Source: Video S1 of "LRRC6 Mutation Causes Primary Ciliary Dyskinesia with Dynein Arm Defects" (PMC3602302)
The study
The authors study two families with primary ciliary dyskinesia (PCD), an inherited disorder of motile cilia, look for the gene involved, and test what LRRC6 does in human airway epithelial cells, using patient nasal cells and shRNA silencing.

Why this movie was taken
It is the healthy control, meant for comparison with a matching movie of nasal cells from a PCD subject. It shows nasal epithelial cells from a healthy, non-PCD person, with no gene silencing. The methods describe high-speed videomicroscopy on an inverted microscope with a 20X phase contrast objective at 37°C, and collection of subjects' nasal cells from the inferior turbinate with a cytology brush; that these details all apply to this healthy sample is likely but not spelled out. Single grey-scale panel inside a black border; there is no fluorescent marker. No clock or scale bar is visible in the frames supplied, and the frame rate, playback speed and pixel size are not stated.

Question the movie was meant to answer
Do the cilia of nasal epithelial cells from a healthy person move, and if so, where and how?

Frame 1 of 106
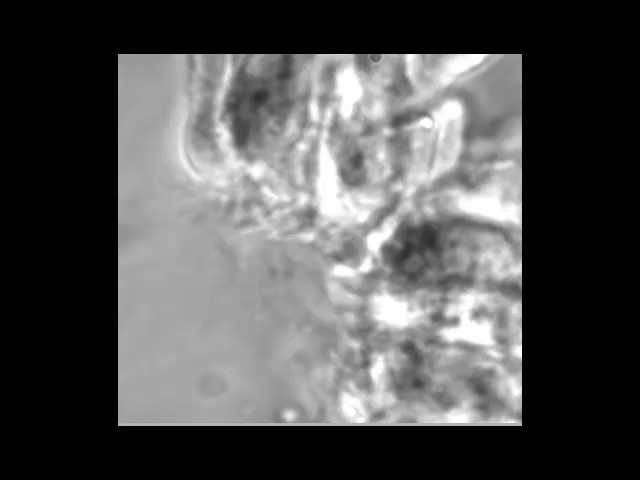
This is a clump of brushed nasal epithelium, still joined as a sheet, with columnar cells packed side by side and their apical ends facing the open fluid. Phase contrast outlines the cell bodies, which are probably darkest where organelles and nuclei are dense. In airway epithelium generally, each multiciliated cell carries a couple of hundred cilia, each about 6–7 µm long and built on a 9+2 microtubule axoneme. Outer and inner dynein arms use ATP to slide neighbouring doublets, and the axoneme's linkages convert that sliding into bending. Coordinated strokes at roughly 10 per second then carry mucus along the airway. Other work places LRRC6 in the cytoplasm, where it helps preassemble dynein arms before they enter the cilium, so losing it should stall cilia without removing them. These unsilenced control cells set the baseline for that comparison.

Here the cells bordering the fluid keep a fringe of fine, hair-like projections, clearest along the apical edge of the upper group, where many lie slanted or nearly flat along the surface. Differing tilts would fit cilia caught at different stroke phases, but bent, immotile or matted cilia could look the same. A single frame cannot show beating; the next ones must show whether this fringe changes shape while the cell bodies stay put.

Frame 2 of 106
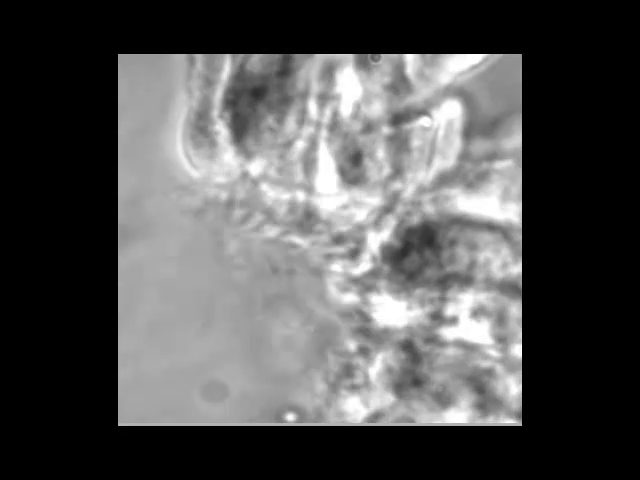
The cilia hold clearly different positions in these two frames, the first sign that this fringe is motile. Along the apical edge of the upper cells, the tangled, near-flat projections have given way to a row of roughly parallel, slanted ones. Fine strands now also reach across the cleft toward the neighbouring group, where there was a dark gap. The apical border beneath the bright wedge between cells now shows as a distinct line, probably because cilia that overlapped it have swung aside.

The cell bodies keep their shapes and shift only slightly, far too little to explain the rearranged fringe, so the bending is most likely within the cilia, as expected if dynein arms are sliding doublets. In the same step, however, a large pale rounded body beside the lower group has become abruptly distinct in the fluid. The record may therefore skip here, and the two postures need not be neighbours in time. Neighbours sharing a tilt hints at coordination. Passive bending or a slower rearrangement remains possible; a return to the earlier posture within the next frames would support active beating.

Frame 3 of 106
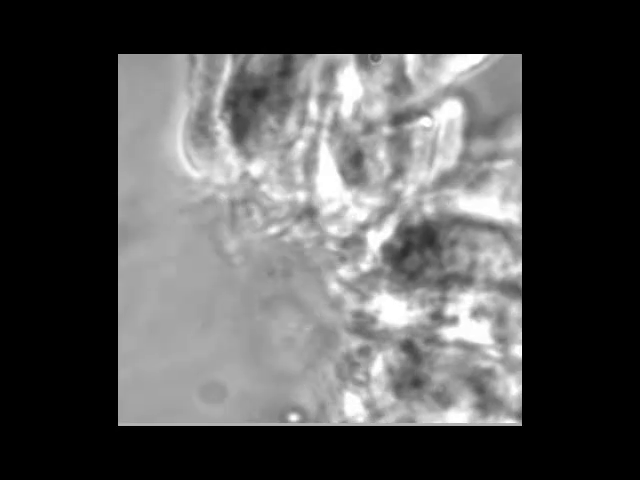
The cilia have bent again, and some of the last interval's changes have reversed, as expected of a fringe that cycles rather than drifts. Along the upper apical edge, the row of parallel slanted cilia has broken up into curved and crossing shafts, while faint strands near the rounded corner cell now reach out into the fluid. The line beneath the bright wedge is obscured again, probably by cilia swinging back across it, and the long strands spanning the cleft are gone.

The apical margin of the neighbouring group rearranges too, so motility is not confined to one cell. Cell bodies hold still, and the round body in the fluid moves only slightly, which makes passive bending by bulk flow less likely and favours dynein-driven bending within each axoneme. The lost shared tilt could mean neighbours at different phases, as in a metachronal wave, or disturbed coordination in a brushed clump. Stroke direction and frequency remain unreadable, because each frame step may span much of a beat.

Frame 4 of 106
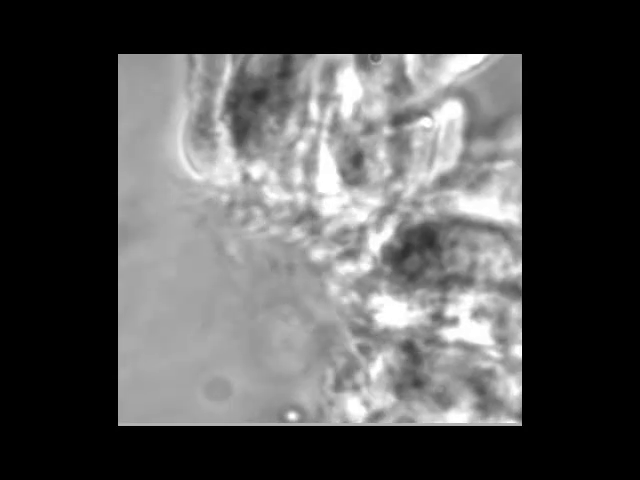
The cilia have swung into another posture, and part of it repeats one seen earlier, which strengthens the case for cyclic, self-driven bending. The apical border at the base of the bright wedge is a crisp line again, as in frame 2, after being obscured in frame 3, so the cilia overlying it have probably swept across and away.

Along the upper cells, the long curved shafts have given way to a shorter, beaded fringe close to the surface. Such folding would suit a recovery stroke, when cilia generally bend low to reduce drag, but cilia tilting along the viewing axis would look equally short. The strand by the rounded corner cell behaves differently: it still reaches about as far into the fluid, only straighter and a little fainter, so it may not be beating with the fringe. At the cleft, bright tufts now project into the fluid, and the lower group's margin also changes, with a fine slanted strand appearing. These regions therefore need not share one phase. Cell bodies stay put, and the round body only drifts slightly.

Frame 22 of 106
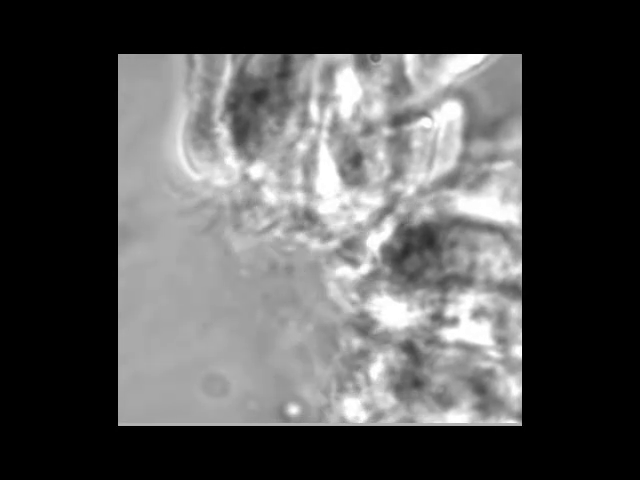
The cilia are still beating after several cycles, so this is sustained motility rather than a single twitch. That fits dynein arms that keep working while the cell supplies ATP. The fringe along the upper apical edge and at the cleft reshapes on every frame, at roughly one beat per two to two and a half frames, so frames 7 to 22 hold about six or seven beats. The lower group's slanted strand is gone, but its margin keeps moving too. A fine strand still reaches into the fluid beside the rounded corner cell. The cell bodies and the wedge between them are almost unchanged, so the sheet anchors the beat without visible damage or detachment.

The fluid shows more than rocking. Between frames 6 and 7 the pale body abruptly fades and a small bright body beside the lower group jumps back, both in one step; that points to a break in the record, not flow. From there, the bright body creeps steadily toward the lower group, by about half the dark round body's width, and brightens, while the pale body becomes distinct again. Ciliary flow could carry the bright body, but bulk drift or refocusing could too. The dark round body only rocks near its place.

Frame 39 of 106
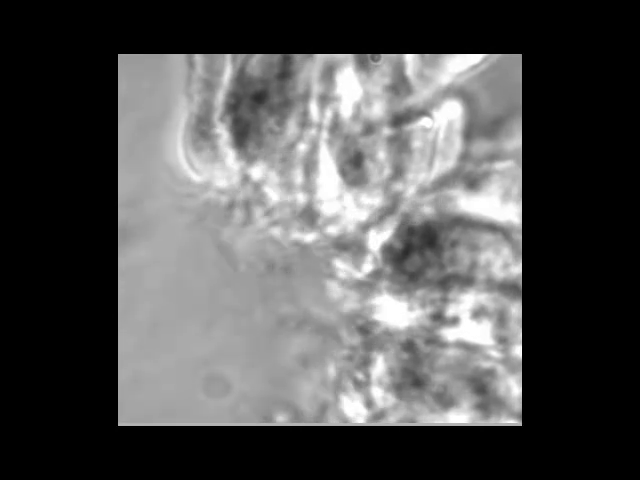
The ciliated cells keep beating on both groups up to frame 37, but the record then replays, so later frames cannot count as further endurance. Frames 34 to 37 repeat the fringe postures of frames 3 to 6, with frame 34 almost identical to frame 3, and frame 38 brings the same sudden jump as frame 7. Beating cells do not return every cilium and every drifting particle to the same places at once, so this is a clip of about 31 frames starting again. Within it, the fringe changes posture along the upper apical edge, across the cleft and on the lower group's margin without a pause. This fits continued ATP supply and working dynein arms, although the frames show bending and not the motors themselves.

The cell bodies and the wedge between them look the same, so the sheet holds as a firm base for the beat. Before the restart, the small bright body stops advancing and hovers beside the lower group, jostled from frame to frame, while the pale body becomes a distinct rounded outline. Their apparent retreat and fading at frame 38 belong to the restart, not to ciliary flow. The strand below the rounded corner cell is visible again.

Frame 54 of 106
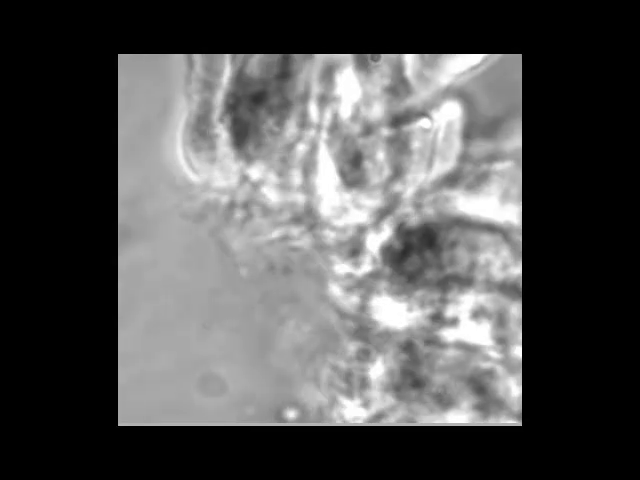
The cilia alternate between two recurring postures, and their rhythm is now readable: the upper apical edge completes a beat about every 2.3 frames, so it nearly swaps posture on alternate frames before slipping. Along that edge, cilia lie as parallel slanted shafts, then become short or blurred tufts, then align again. In healthy nasal brushings elsewhere, cilia average about 10 beats per second (PMC7545929); if these do the same, a frame would represent roughly 1/23 of a second, but that is a guess.

The patches do not all keep this rate. The upper part of the cleft beats with the upper edge, whereas the lower part of the cleft is slightly faster, near 2.2 frames per beat, and the lower group's margin seems faster still, near two. In these last frames crisp cleft tufts appear when the upper shafts are least distinct. With unequal rates, such an offset should drift where the faster patches contribute, so neighbouring cells are probably only partly coupled through the fluid.

These frames replay the earlier pass, sampled at slightly different moments, and the small bright body repeats its one-way creep toward the lower group while brightening. Cell bodies and wedge stay unchanged.

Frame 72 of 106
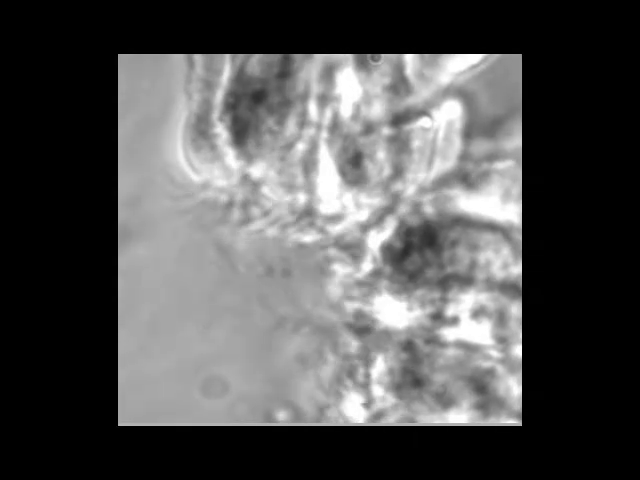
The ciliated cells show the same repetitive beat, with the axonemes bending while the epithelium holds them in place. Along the upper apical edge, the shafts slope down toward the cleft on one frame, then lie short or tilt the opposite way on the next. This reversal fits dynein-driven, back-and-forth bending better than a one-way push by flow. With so few frames per cycle, I still cannot tell power stroke from recovery.

Slanted shafts and bright cleft tufts now appear together, rather than in turn as at frame 54. This fits patches that beat at slightly different rates: the lower part of the cleft runs a few hundredths of a cycle ahead on each frame, so about a dozen frames are enough to shift their relation visibly. The clip restarts again at frame 68, and frame 72 falls early in the pass whereas frame 54 lay midway, so this is an earlier moment of the same footage and not a later change in coordination.

The restart also puts the small bright body and the pale body back where each pass begins, so their return says nothing about flow. The oblique strand below the rounded corner cell is visible from frame to frame, and the cell bodies and wedge are unchanged.

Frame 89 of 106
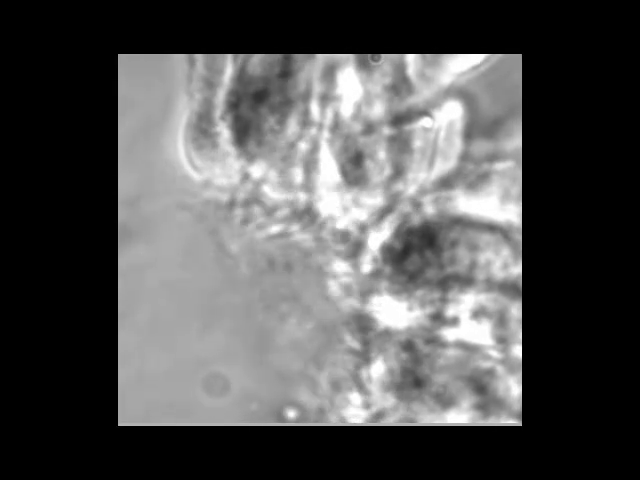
The nasal cells beat their cilia through this stretch as before, but it replays the middle of the clip, so it confirms the beat without showing that activity lasts longer. Frames 74 and 78, for example, are almost identical to frames 43 and 47. Other frames fall between moments sampled before, which gives a finer view of the same beats. Read together, they make the upper edge's rate of about 2.3 frames per beat more secure, because the intermediate postures fall where that rate predicts.

Along the upper apical edge, the cilia alternate between long, slanted shafts and a shorter, blurred fringe, here caught in the shorter state. The cleft cilia form their brightest tufts as the upper shafts shorten, the offset seen at frame 54, which lies near the same part of the clip. The lower part of the cleft again beats slightly faster than the upper edge, so the patches are probably only partly coupled through the fluid.

The small bright body repeats its creep toward the lower group and then hovers there, jostled on alternate frames, while the dark round body rocks in place. Some nearby fluid may therefore be moved one way, but drift or refocusing could explain it.

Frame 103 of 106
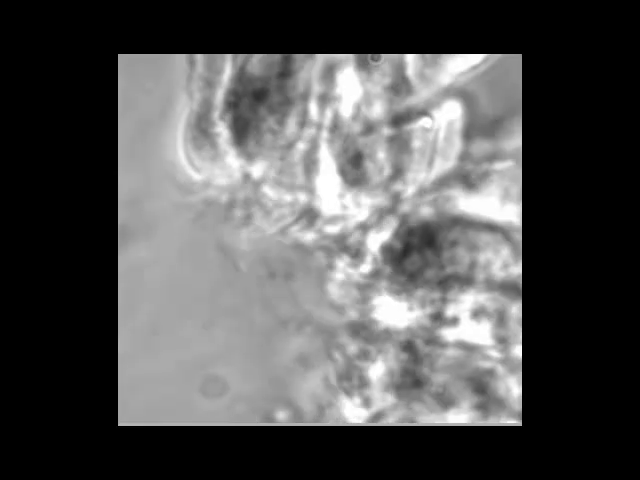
The healthy cells' cilia still swing through the same postures here, because the clip is ending one pass and beginning another. At the cleft, long curved shafts that span the gap gather into compact bright tufts, spread out again, and are now back as tufts. The lower group's margin alternates too, with slender slanted cilia appearing and then breaking into short, crossing forms, so both cell groups clearly bear motile cilia. Within a pass, the repeats from beat to beat are imperfect, as expected when frames catch shifting phases and patches beat at slightly different rates. By contrast, frames 90 and 95 reproduce frames 59 and 64 almost exactly, which is replay and not regularity of the cells.

The cell bodies stay fixed, so bending is probably driven within each axoneme by working dynein arms, the activity expected to fail without LRRC6, although this control alone does not test that. The clip restarts at frame 99, so the small bright body's jump away from the cells is no ciliary effect; its real motion in each pass is toward the lower group. The dark round body rocks near its place, and steady transport remains unproven.

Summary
These healthy nasal epithelial cells beat their cilia while their bodies hold the sheet still. In airway cells generally, dynein arms use ATP to slide axonemal doublets, and the axoneme's linkages turn that sliding into bending. LRRC6 is thought to help preassemble those arms in the cytoplasm. The 106 frames are one clip of about 31 frames played over and over: it restarts at frames 7, 38, 68 and 99, and many frames are near-exact copies (3 and 34, 14, 45 and 106, 43 and 74). Frame 1 also lies out of sequence before frame 2. The movie therefore shows about 13 beats of the upper edge, not a long recording, and beating late in the file cannot show endurance. Within the clip, beating never pauses along the upper apical edge, in the cleft or on the lower group's margin. The upper edge and upper cleft complete a beat about every 2.3 frames, the lower cleft about every 2.2, and the lower margin probably about every 2. A small bright body creeps toward the lower group early in each pass and then hovers; the dark round body only rocks. With no clock, times can be given only as frame numbers.

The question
Yes, the cilia move, and the movie answers that part clearly. It also shows where: on the fluid-facing apical borders of both cell groups and in the cleft between them, while cell bodies stay put. How they move is answered partly. The cilia swing back and forth between long slanted shafts and short tufts, at a rate known in frames but not in beats per second, because the frame rate is not given. Waveform, power-stroke direction and any metachronal wave stay hidden. In the matching movie of cells from a PCD subject with an LRRC6 mutation, the cilia still project from the surface, but once small shifts of the whole clump are allowed for, the fringe changes no more than the cell bodies do. Here the fringe changes several times more than the bodies. That contrast fits loss of dynein arms without loss of cilia, though one movie of each cannot prove the cause.

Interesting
First, neighbouring patches beat at slightly different rates, so their offset drifts: opposed near frames 54 and 89, together at frame 72, which is an earlier moment of the same pass. They are probably only partly coupled through the fluid. I am fairly confident of the difference between the upper edge and lower cleft, less so for the lower margin; filming at several hundred frames per second and measuring rate and phase patch by patch would decide.

Second, the small bright body moves one way by about half the dark round body's width over the first half of each pass, then stalls, while the dark body stays. Ciliary flow that recirculates beside the clump could do this, but so could drift or refocusing at the edge of view. My confidence that it moves is high, that cilia move it low. Tracer beads, with mapped stroke directions, would test this.

Third, a fine oblique strand in the fluid below the rounded corner cell keeps much the same shape through the first half of each pass, over several beats, and changes later. That argues against beating cilia caught at one phase; it could be mucus or a sluggish ciliary bundle. My confidence is low; acetylated tubulin and mucin staining would distinguish them.

